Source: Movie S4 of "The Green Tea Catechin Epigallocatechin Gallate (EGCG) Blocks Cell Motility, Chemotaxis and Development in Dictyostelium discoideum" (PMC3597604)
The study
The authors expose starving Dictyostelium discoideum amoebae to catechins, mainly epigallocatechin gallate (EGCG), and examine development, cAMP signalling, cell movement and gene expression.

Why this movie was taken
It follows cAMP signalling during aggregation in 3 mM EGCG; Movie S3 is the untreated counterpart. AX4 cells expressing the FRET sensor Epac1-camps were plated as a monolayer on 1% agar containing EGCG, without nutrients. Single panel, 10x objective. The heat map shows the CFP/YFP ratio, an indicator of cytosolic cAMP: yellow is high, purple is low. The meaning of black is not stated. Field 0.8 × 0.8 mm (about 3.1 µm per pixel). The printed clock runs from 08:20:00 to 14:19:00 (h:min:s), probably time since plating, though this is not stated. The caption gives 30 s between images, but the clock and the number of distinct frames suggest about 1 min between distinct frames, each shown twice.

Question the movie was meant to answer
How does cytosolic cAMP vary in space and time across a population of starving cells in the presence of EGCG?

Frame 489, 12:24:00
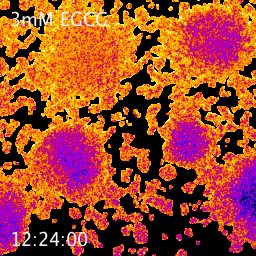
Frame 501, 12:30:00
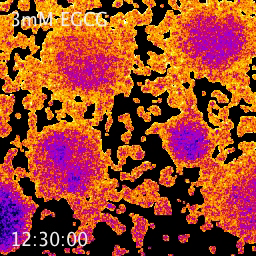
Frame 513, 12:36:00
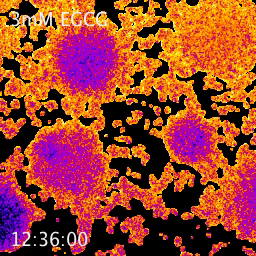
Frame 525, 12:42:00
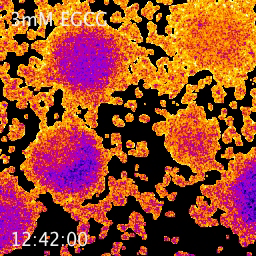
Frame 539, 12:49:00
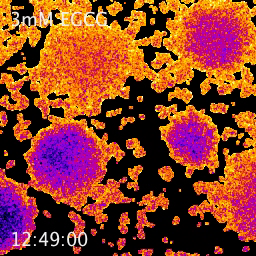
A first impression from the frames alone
A probable rotating wave appears in a group only about 250 µm wide and then gives way to whole-group pulses. From about 12:24 to 12:43 the low-cAMP zone changes sides repeatedly with a repeat near 3.4 minutes, faster than neighbours near 5 minutes. By 12:46 the whole group is deeply low together, and it then pulses near 5 minutes with larger swings. A group this small barely fits a rotating wave, so it may sit near the minimum size that can hold one. Rotating waves and their faster tempo are established in Dictyostelium; spontaneous return to bulk pulsing in an isolated group is the less expected part. About three samples per turn make the sense of rotation uncertain.

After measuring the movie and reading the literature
A brief rotating cAMP wave in one group
In one of six clusters of EGCG-treated amoebae measured, the cAMP signal switched from whole-cluster pulses every 5 minutes to an off-centre source firing faster, then for about a quarter of an hour to a wave circling a point every 3.3–3.4 minutes, and then back to whole-cluster pulses, while the other five kept beating at about 4.5–5.3 minutes.

What went against the claim comes first. This is one event, in 1 of 6 groups, in the only EGCG cAMP movie. The fast tempo began about 15 min before any rotation could be found. By 14:10 several groups with no detected rotor had also shortened to 3.5-4.1 min. In untreated cells the period fell to about 4.2 min before rotors were detected. So a rotor is not needed for faster beating.

The observation itself holds. The lower-left group beat every 5 min almost in unison (coherence 0.99), ran fast from 12:07 to 12:43 (centre intervals 2.9-4.1 min), then returned to 5 min in unison. The other five groups stayed near 4.5-5.3 min in the same frames, so this is not a timing or display fault.

Rotation fills only the second half. From 12:08 to 12:23 the group had an off-centre western source and no singularity. At 12:24 an opposite-sign pair appeared; one core moved south-east and was gone after 12:30. The other kept winding number +1 at about 12:25-12:40: 500 of 500 bootstraps at 12:30-12:36, 0 of 1000 for a single-focus null. Two competing foci mimicked winding in some window in 60 of 300 simulations, but in all four windows, as in the data, in 1 of 300. Rotation was clockwise on screen. The west made 11 beats to the east's 10, which two unequal foci could also give.

The core drifted north-west. Short windows lose it at 12:39-12:40, and the last fast beat ended at 12:42.8. It was last seen inside the group, so exit at the margin was not observed. That its loss restored the slow beat is a coincidence in time, not a tested cause. The smaller bulk swing is mostly cells out of step, with a modest fall in local amplitude. The group was about one wavelength (260 µm) wide; a minimum size is untested.

Untreated cells (Movie S3) held two same-sign rotors at about 3 min for 43 and 56 min: a positive control for the method, and a contrast in persistence from one movie each.

The source paper already plots the key surprise. Figure 5C comes from this group; its legend says the period shortened at 730-760 min, then returned, and that fast oscillations seem unstable under EGCG. The text says some spirals occur. It does not connect the two. Wave break, 3-4 min rotation and unstable singularities are known (PMC10027319); spiral loss under latrunculin occurs by another route (PMC4938087). What remains is a phase map of one plotted episode.

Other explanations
1. Two foci, or a back-and-forth front, without a singularity. For: false winding in at least one window in 60/300 simulated two-focus runs; the 11-to-10 cycle count fits this too. Against: all four windows in only 1/300, as in the data; single-focus null 0/1000; continuous slanted stripes round the ring. A single focus IS right for 12:07-12:23. About 7% for 12:27-12:39.
2. A fast pacemaker alone sets the tempo and the rotor is a by-product. For: shortening precedes the singularity; groups without a detected rotor reach 3.5-4.1 min by 14:10; in S3 the period falls from 5.5 to about 4.2 min by 7:28, before rotors are detected at 7:58. Against: fast beat and rotor end within about 3 min of each other. About 35%, not excluded.
3. The normal developmental shift to 3 min begins and fails under EGCG (authors' reading, Fig 5C legend). Compatible with the above; about 40% as the ultimate cause of the return. The late shortening in several groups argues against a complete block.
4. Sampling or display artefact. Against: no repeated frames, three read-outs agree, other groups unaffected, and the paper's Fig 5C shows the same interval from this group. Under 3%.
5. A multi-armed or 3-D scroll wave. Winding is 1 at r = 8, 12 and 16 px, so one-armed in projection; depth untested.

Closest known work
Nearest opened: PMC3597604 (source): same group, same interval, same fast-then-slow trace in Fig 5C; lacks the spatial pattern. What is left as new: a phase map of that one episode.

PMC10027319 (opened, passages): phase singularities in aggregating Dictyostelium; wave break when a wave meets an asymmetric wave at a refractory border; frequency rising to once every 3-4 min with rotation; 'the phase singularity and spiral wave are unstable and disintegrate' after the cell ring contracts. Same: birth by wave break, fast tempo with rotation, instability in compact aggregates. Differs: decay is to multi-armed spirals, not to slow bulk pulsing; no EGCG.

PMC6478855 (opened, passages): FRET cAMP waves; single spiral becoming multi-armed in tgrB1-/tgrC1- aggregates. It cites Siegert and Weijer 1995 on spiral and concentric waves in mounds (not opened). Differs: arms increase.

PMC4938087 (opened, passages): spiral centres near latrunculin vanish by entrainment to faster waves from outside; wavelet phase maps. Differs: here the group was itself the faster one and its neighbours did not take over.

PMC6408547 and PMC6345914: abstracts only. Searches for small-domain rotor limits returned cardiac or generic models, not opened.

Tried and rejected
Direct inverse of the Fire LUT: poor fits from chroma compression; R+G-B, G and -B used instead. First bootstrap used windows about 20 min too early; its winding, null and wavelength numbers are discarded (only segmentation sizes kept) and redone in a check. First whole-field search gave no output, rerun at half resolution. Early whole-field singularities in S4 (before 10:15) fit poorly (R2 0.29-0.46) and are not counted. The west/east cycle count was dropped as proof of rotation, since two unequal foci give it too. 'Rotor drives the fast tempo' was dropped as a start: tempo leads it. 'Rotor left at the margin' was dropped as seen. Early group diameter could not be segmented because groups join the lawn.

